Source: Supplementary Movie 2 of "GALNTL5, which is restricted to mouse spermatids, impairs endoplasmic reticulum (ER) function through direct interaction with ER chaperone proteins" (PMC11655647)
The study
GALNTL5 belongs by sequence to a sugar-transferring enzyme family but has no such enzyme activity; in mice it is normally made only in differentiating spermatids. The authors built lines of GC-2spd(ts), a cultured mouse spermatocyte-derived cell line that does not normally express it, in which adding the chemical cumate turns on GALNTL5 tagged with GFP. They use these lines to ask what the protein does in cells.

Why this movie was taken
It is the induced condition, GALNTL5-GFP/GC-2spd cells with cumate; a companion movie shows the same line without cumate. Single panel, phase contrast only, so the GFP is not shown and brightness does not report GALNTL5. Live cells at 37 °C and 5% CO2; 254 frames about 17 min apart, over about 72 h. The printed clock (hours and minutes) runs from 0h00m to 71h41m; its exact offset from cumate addition is not stated. No scale bar in the frames.

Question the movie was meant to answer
How do the number, shape and behaviour of the cells change, if at all, over three days of continuous GALNTL5-GFP expression?

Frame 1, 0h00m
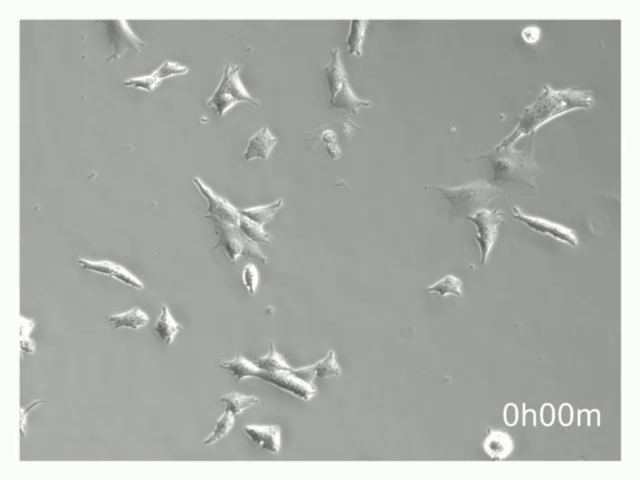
GC-2spd(ts) cells are immortalised cells derived from mouse spermatocytes that no longer carry out meiosis in culture. They grow as an adherent line, gripping the substrate through adhesions, pulling with actomyosin, crawling, and rounding up to divide. Cumate makes them produce GALNTL5-GFP, a spermatid protein they normally lack, so the experiment asks whether a cell without its usual partners tolerates it. A harmless protein should let the population climb towards confluence; slowed division, or death offsetting division, would hold numbers down.

At the start the population is sparse, about forty cells singly or in small clusters, with ample free substrate, so crowding should not limit growth. Most cells are attached and polarised, as spindles or polygons with pointed protrusions and retraction tails. They vary in spreading: two thin, low-contrast cells lie flat beside thicker, phase-bright neighbours, which are speckled with granules or vacuoles. Two cells are round and bright; the larger may be in mitosis, but one frame cannot separate that from detachment or early death. A small, lobed cell with trailing fibres is probably retracting or dying. This mixture is compatible with ordinary culture, and since the time since induction is unknown, none of it can yet be assigned to GALNTL5.

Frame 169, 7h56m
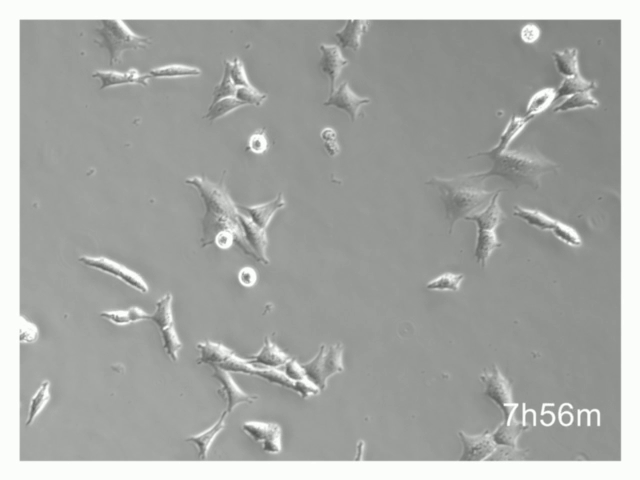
The population is proliferating: cells enter mitosis, finish it and reattach, raising the number from about forty to about fifty. In the lower-left pair, the diamond-shaped cell rounds by 2h33m, is flattened again by 3h58m, and is now two cells end to end. Its neighbour rounds at about 6h14m, is a doublet at 7h39m and has already respread. A cell in the upper-right chain rounds by 3h58m, cleaves at 4h32m and is flat within half an hour. This fits mitotic rounding, in which cells loosen their adhesions and stiffen the actomyosin cortex while the spindle forms, then spread as daughters. Daughters mostly stay in contact, so clusters grow by division with little dispersal.

The large round cell near the bottom was in mitosis: by 1h08m it splits, and its daughters crawl apart as flat cells. The smaller one at the top has stayed round throughout, too long for ordinary mitosis, and is probably arrested or dying. The lobed cell lost its fibres within about half an hour and remains shrunken, which supports death. Three newly round cells near the central cluster may be dividing. So far GALNTL5 causes no evident general division block, although its level is unknown.

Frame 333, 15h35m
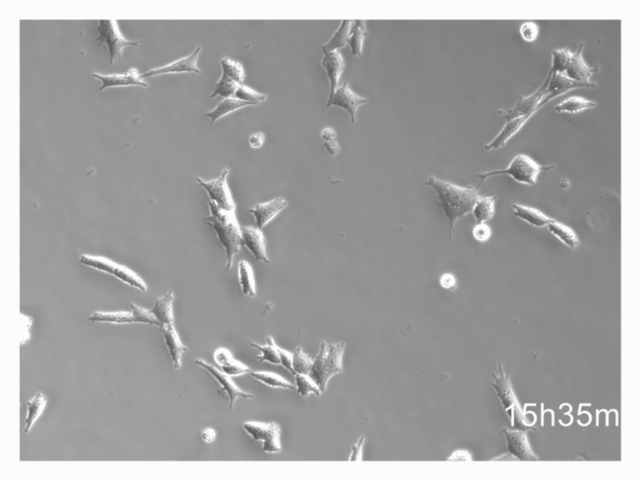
Cell loss now begins to offset division, so the attached population makes little net gain. Of the three round cells near the central cluster, two respread by about 10h29m, as expected after mitosis, although two daughters cannot clearly be resolved for either. The third blebs for about three hours and shrinks to a small round remnant by 13h02m, which fits apoptosis better. A cell in the lower cluster rounds at about 11h20m, blebs briefly at 13h02m, cleaves by 13h19m and has respread as two daughters by 15h35m; here the blebbing is part of cytokinesis, so blebs alone do not mean death. A spindle cell below it, by contrast, retracts, rounds and shrinks, and so is probably dying. The isolated cell on the right stays round for about four hours, suggesting arrest or death. The persistently round cell at the top turns bilobed at about 10h46m, then becomes one oval, slightly angular body, so it is alive but has not divided.

The broad, thin cell on the right withdraws its lamella after about 13h, becoming a domed body with two thin processes; its flat neighbour narrows too, and part of the spindle group below rounds at 15h18m. Actomyosin contraction with weakening adhesion could underlie this, as could preparation for mitosis. Stress from GALNTL5 is possible, but background culture death would look alike.

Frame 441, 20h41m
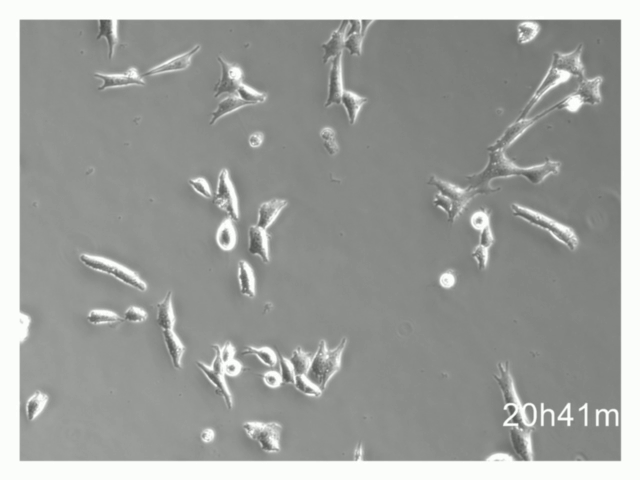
Division continues, and the two broadest cells on the right both complete it. The domed cell with thin processes is fully round by 15h52m, a doublet by 17h17m and two flat daughters by 18h08m. Its flat neighbour rounds by 18h08m, elongates, cleaves by 19h50m and has two spreading daughters at 20h41m. Their earlier narrowing therefore reads as pre-mitotic retraction. These cells can still assemble a spindle, divide and rebuild adhesions promptly.

Other cells fare less clearly. One cell of the rod-shaped pair on the right is round from 16h43m to about 18h08m and respreads by 18h42m; the timing fits mitosis, but two daughters are not resolved. Two in the upper-right cluster stay bright and rounded for over three hours, so slow mitosis or early death are both possible. In the triangular cluster at upper left a spread cell pulls in, blebs at 17h00m and is a small ball inside a pale halo by 17h34m, which fits apoptosis followed by membrane swelling. The isolated round cell never reattaches, strengthening arrest or death. Meanwhile, central and left-hand cells become smoother, more compact and less connected, probably through weaker adhesion or greater contractility. In the uninduced companion culture, cells at this clock time are spread and increasingly linked, so GALNTL5 is a candidate cause.

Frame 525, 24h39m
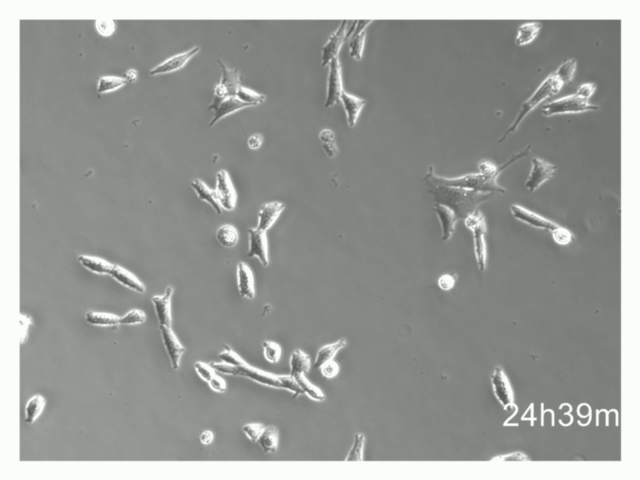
Cell death is now the most prominent process on the right, striking cells next to well-attached neighbours. In the upper-right cluster the two long-rounded cells flatten again by 21h32m, so they had not died and probably went through a slow mitosis, although daughters cannot be counted. At 21h49m a cell in that cluster contracts abruptly, blebs, and collapses into a granular remnant on a neighbour, probably one that had been spread until then. The long cell bridging to the flat group pulls into a ball by 23h14m and has shrunk within an hour, with a pale swelling beside it. The bright cell below that group rounds at 20h07m, blebs at 21h32m and also ends as a remnant, without visible daughters. Blebbing and shrinkage fit apoptosis, in which caspases drive actomyosin contraction and detachment. One end of the rod-shaped pair rounds by 22h40m and blebs strongly at 23h48m, so it is probably dying too.

The large central round cell elongates, rounds again and turns dim and granular, perhaps a failed division followed by death. At the lower right, long spread cells shorten to compact bodies from about 22h. Several lower-cluster cells nevertheless respread into an end-to-end chain, and the flat daughters remain attached. Division and loss look roughly balanced, whereas the uninduced culture has by now nearly doubled the area it covers; GALNTL5 toxicity is plausible.

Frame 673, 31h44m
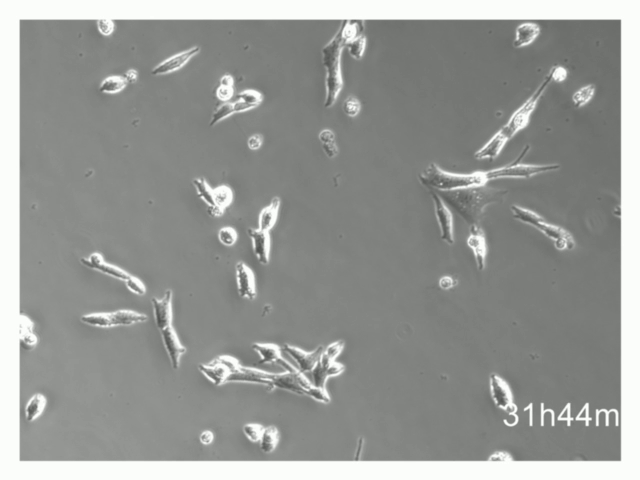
The population still turns over without clear net growth, as cells enter division while others collapse. In the upper end-to-end pair on the left, both cells are round together at 28h03m but their fates differ. One had been round since about 27h20m, blebs from 28h20m to 29h11m and shrinks to a small ball by 30h02m, so it probably died; the other is round for under an hour, lengthens at 29h11m and by 31h27m is pinched into two linked bodies, most likely daughters. The lower cluster does better: its rounded cells flatten and interlink, and another that rounds at about 29h to 31h has respread, probably by dividing.

Two cells die in the upper-right chain. The long right-hand arm lets go at 28h20m, becomes a ball within about half an hour and dims to a remnant beside its compact neighbour; the cell at the top end blebs at 30h53m and is a bright ball at 31h44m, still tethered. Below the central upper chain, a triangular cell detaches abruptly into a dim, granular ball by 30h36m, which suggests death more than mitosis. Next to the flat group, a free polygonal cell makes contact by 25h47m, then narrows into a spindle, so motility and adhesion persist. The rod pair's blebbed end has shrunk to a small ball beside one surviving elongated cell, which supports apoptosis.

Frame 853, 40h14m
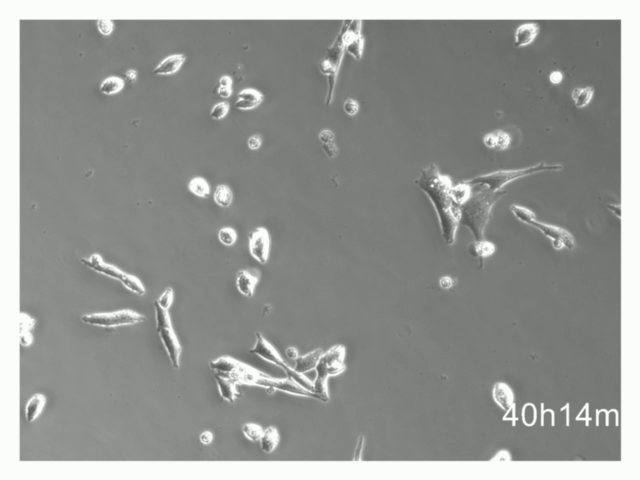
The culture is losing spread cells to retraction and death without matching growth: division has become sparse, while more cells pull in their processes and stay compact. In the upper-right chain, the lower cell reaches the flat group by 33h09m; the upper one releases its tether to the bright ball by 35h59m, separates by 39h06m and is a blebbed, lobed body at 40h14m, probably dying, though late mitosis is possible. In the upper central chain a spindle blebs violently at 34h00m and is a ball with a pale swelling by 35h42m. The remaining spindle in the central cluster balls up by about 36h16m and has not respread four hours later, while its round neighbour develops a pale, swollen bleb at 34h00m. Such ballooning marks secondary necrosis, the membrane failure that follows apoptosis when no phagocyte clears the cell (PMC5216131). Nearby, two cells lying end to end retract between 38h32m and 40h14m into what looks like one large oval body, either fused or tightly overlapped.

Some cells still cycle. The top cell of the vertical pair on the left is round from 35h08m and attached again by 37h24m, leaving a three-cell chain, and the lower cluster's left end also contracts and begins to respread.

Elsewhere, spindles shorten into smooth, lemon-shaped cells, probably through weakened adhesion. That loss fits cumulative stress from GALNTL5, since uninduced cells at this time are still spreading over free substrate.

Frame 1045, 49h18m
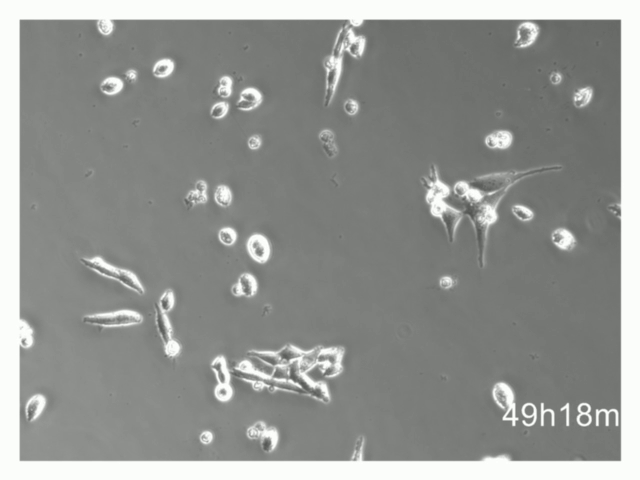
The culture is now splitting into a few adherent groups that still turn over and many compact cells that neither respread nor divide. In the lower cluster, a cell rounds by 42h30m and is no longer round at 44h46m; the diagonal spindle is round from 44h46m, lengthens and constricts at 46h28m, and has respread by 47h36m. At the cluster's left end a ring-shaped cell is replaced by two bodies at 48h44m, and another has just rounded. These look mitotic, and the cluster gains interlinked cells. In the flat group, the left cell holds its spread shape until 48h10m, rounds into a ring by 48h44m while two retraction fibres keep its footing, and at 49h18m forms paired bright lobes, the sequence expected of mitosis.

Elsewhere death accumulates. The balled-up central cell fragments by 44h46m, supporting apoptosis; one of the bottom pair has blebbed by 48h10m; and the lowest cell of the vertical chain on the left, still spread at 47h53m, is a bubbling ball by 48h27m. The lobed upper-right cell has stayed rounded for nine hours, which argues against late mitosis.

The elongated pair beside the flat group separates into two compact bodies by 43h38m, probably losing adhesion. Persistent lemon-shaped cells suggest arrest, and GALNTL5 remains a plausible but unproven cause.

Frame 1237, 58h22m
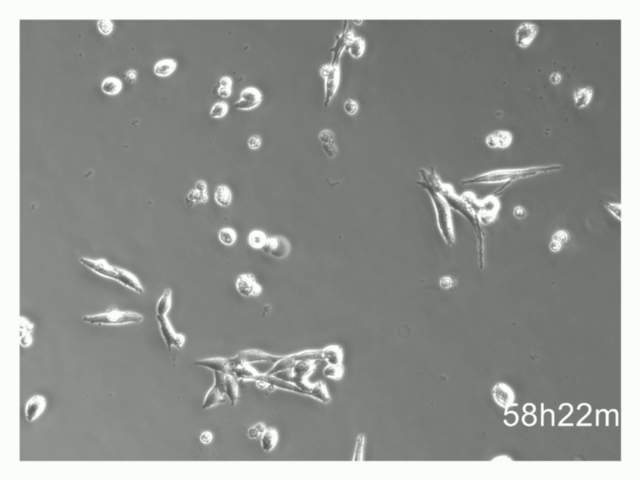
The surviving adherent groups still produce cells, while cells outside them die. In the flat group, the left cell's two bright lobes flatten by 49h52m into a pair of elongated cells lying side by side and spreading along the old retraction fibres, so it completed division. The ring-shaped cell left of the lower cluster flattens by 52h08m and gives way to several pointed cells that join the cluster, again best explained by mitosis.

The large central oval cell rounds by 51h00m, blebs at 56h06m and carries a pale balloon from 57h14m, suggesting loss of membrane integrity. Right of the flat group, one lemon-shaped cell shrinks to a remnant by 53h50m and a larger neighbour becomes a small lobed cluster by 57h14m. Death also takes spread cells: in the horizontal pair on the left, one cell rounds and bubbles from 50h43m and is soon a small ball resting on its elongated partner, and the bubbling cell at the foot of the vertical chain shrinks to a similar remnant. The partners stay attached, so a dying neighbour does not at once kill them. The broad long-tailed cell narrows to a spindle, perhaps from contractility or weakening adhesion.

Many lemon-shaped cells remain unchanged, which strengthens arrest. This uneven response could reflect differing GALNTL5 levels, but phase contrast cannot show that.

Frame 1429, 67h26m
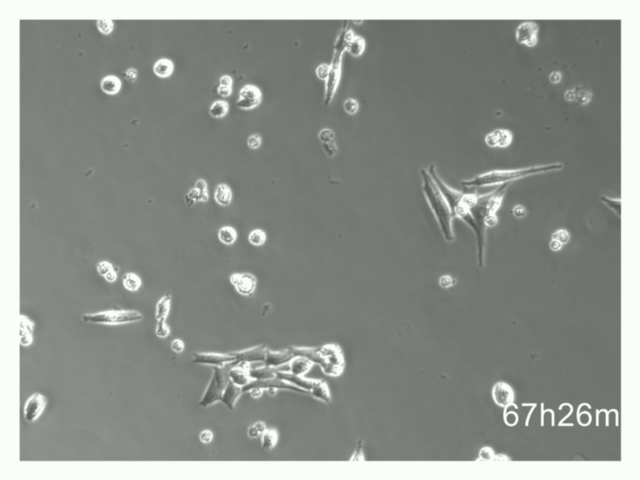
Death keeps reaching cells that were still attached and spread, so the dividing population shrinks towards the lower cluster and the flat group. The upper left-hand spindle still holds two cells, and they die in turn: one end balls up and blebs from 63h28m, then the other rounds by about 66h18m. In the vertical chain nearby, the lower cell rounds by 60h04m, swells and dims by 61h12m, then shrinks, while its partner becomes beaded by 67h26m. Blebbing and shrinkage fit apoptosis; ballooning suggests a later loss of membrane integrity. The central cell's balloon collapses by 64h02m, leaving a small bright corpse, and a loose, ballooned cell drifts across the culture between 62h20m and 63h28m, showing that some dead cells detach altogether.

Lemon-shaped cells are not all stably arrested, as I had favoured. One at upper right blebs at 62h54m and is granular debris by 65h44m, so some are probably dying slowly; another, at top left, merely becomes rounder.

The lower cluster remains broadly spread, but the contracted cells at its right end do not reflatten and turn lobed and granular by 67h26m. In the flat group, the bright lobes give way to spread cells carrying small round bodies, leaving division and death both possible. GALNTL5 toxicity fits: over the same hours the uninduced culture is close to covering its field.

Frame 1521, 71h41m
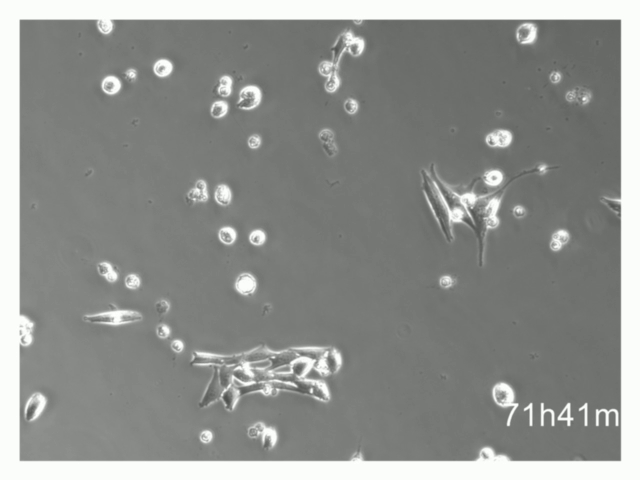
The culture ends three days with more death than growth: fewer than twenty cells appear spread, against about forty mostly attached at the start, amid compact cells and remnants. In the left-hand vertical chain, the beaded cell balls up and blebs by 68h00m, then leaves a dim ghost by 69h42m. This fits apoptosis followed by membrane rupture, since leaking cytoplasm lowers the refractive index that makes a body phase-bright. The top spindle also dies, probably, as its lower end contracts by 68h34m into a small ball that never respreads.

The lower cluster persists. Its lobed right end blebs at 68h00m and leaves a bright granular body beside a pale, flat cell, so one cell there probably died against a surviving neighbour. In the flat group, the long upper cell rounds by about 70h16m, trailing a beaded retraction fibre. Mitosis is plausible, but the movie ends before its fate is clear.

Thus cells can divide under induction, yet loss cancels expansion: cells cover about 14% of the field at the start, a peak of about 19% near 10h, and about 14% again now. The uninduced companion culture roughly triples its cover over the same time and is nearly confluent, and parental GC-2spd(ts) cells given cumate also expand, so neither the line nor the inducer alone explains the loss. GALNTL5-GFP toxicity is the best reading, through a mechanism these movies do not show.

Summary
GC-2spd(ts) cells grow by gripping the substrate, rounding for mitosis and respreading as daughters. Under cumate they do this well at first: about forty mostly attached cells become about fifty by 7h56m, and the two broad right-hand cells each leave two daughters between about 17h and 21h. From about 12h, and more clearly from 22h, other cells bleb and shrink, probably by apoptosis, so loss offsets division. By 31h44m many cells have withdrawn processes into compact spindles or lemon shapes, presumably because adhesion weakens or contractility rises. After 40h division is largely restricted to the lower cluster and the flat group, where a cell rounds at 48h44m and leaves two daughters by 49h52m, while compact cells persist or die. Several balloon (34h00m, 57h14m), which marks secondary necrosis after apoptosis (PMC5216131). Spread cells in the left-hand chains collapse one by one from about 48h. At 71h41m the lower cluster remains interlinked, but elsewhere most cells are compact bodies or remnants. Some cells therefore kept cycling while most lost their spread state.

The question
The movie shows clearly that the induced population does not expand over three days: numbers rise early, then division is cancelled by loss, leaving fewer than twenty spread cells at 71h41m despite ample free substrate. Cells cover about 14% of the field at the start, about 19% near 10h and about 14% at the end. Shape shifts from spread polygons (0h00m, 20h41m) to spindles and lemons (31h44m), then small round bodies (58h22m, 71h41m). Division becomes sparse and localised, and blebbing death accumulates. Exact counts are uncertain because viable compact cells and corpses look alike, and small round remnants still count as covered area.

The paper's other movies narrow the cause. The same line without cumate roughly triples its cover to near confluence by 71h41m, although it starts about twice as dense. Parental cells given cumate also at least double theirs between 24h and 71h, with some death. In a second induced field almost all cells are round by about 67h. So neither the line nor cumate alone explains the collapse, and GALNTL5-GFP is the best candidate. Each condition is one or two fields, and a cumate-induced GFP-only line would still be needed to exclude the tag and high expression as such.

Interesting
First, survivors are grouped. The lower cluster stays spread at 71h41m while most isolated cells have rounded. Neighbours might support survival, or a related clone might express little GALNTL5. The pattern is clear, though one isolated spindle also survives; the cause is a guess. GFP imaging with lineage tracking, and plating at different densities, would separate these.

Second, cells barely leave their original places. The left-hand spindle rounds up at 27h to 29h, loses one of its two cells, and yet the other refills nearly the same footprint until about 63h; compact bodies stay put for days. Cells may be confined to matrix they deposited, guided back by retraction fibres such as those seen in the flat group at 48h44m. I am confident of the immobility, not of the mechanism. Fibronectin coating, paxillin staining and gentle washing would test it.

Third, compact cells can persist for over fifty hours, as at lower left from 20h41m. The round cell at the top stays in place for the whole movie, becoming bilobed at 10h46m and then angular without dividing or spreading, which suggests a living cell that cannot rebuild adhesions. In sperm, GALNTL5 sits on the surface and binds N-acetylgalactosamine (PMC12443989), so interference with surface glycans is one possible route to lost adhesion, but that is a guess. Propidium iodide, a caspase-3 reporter, EdU and cumate washout would tell arrest from slow death.

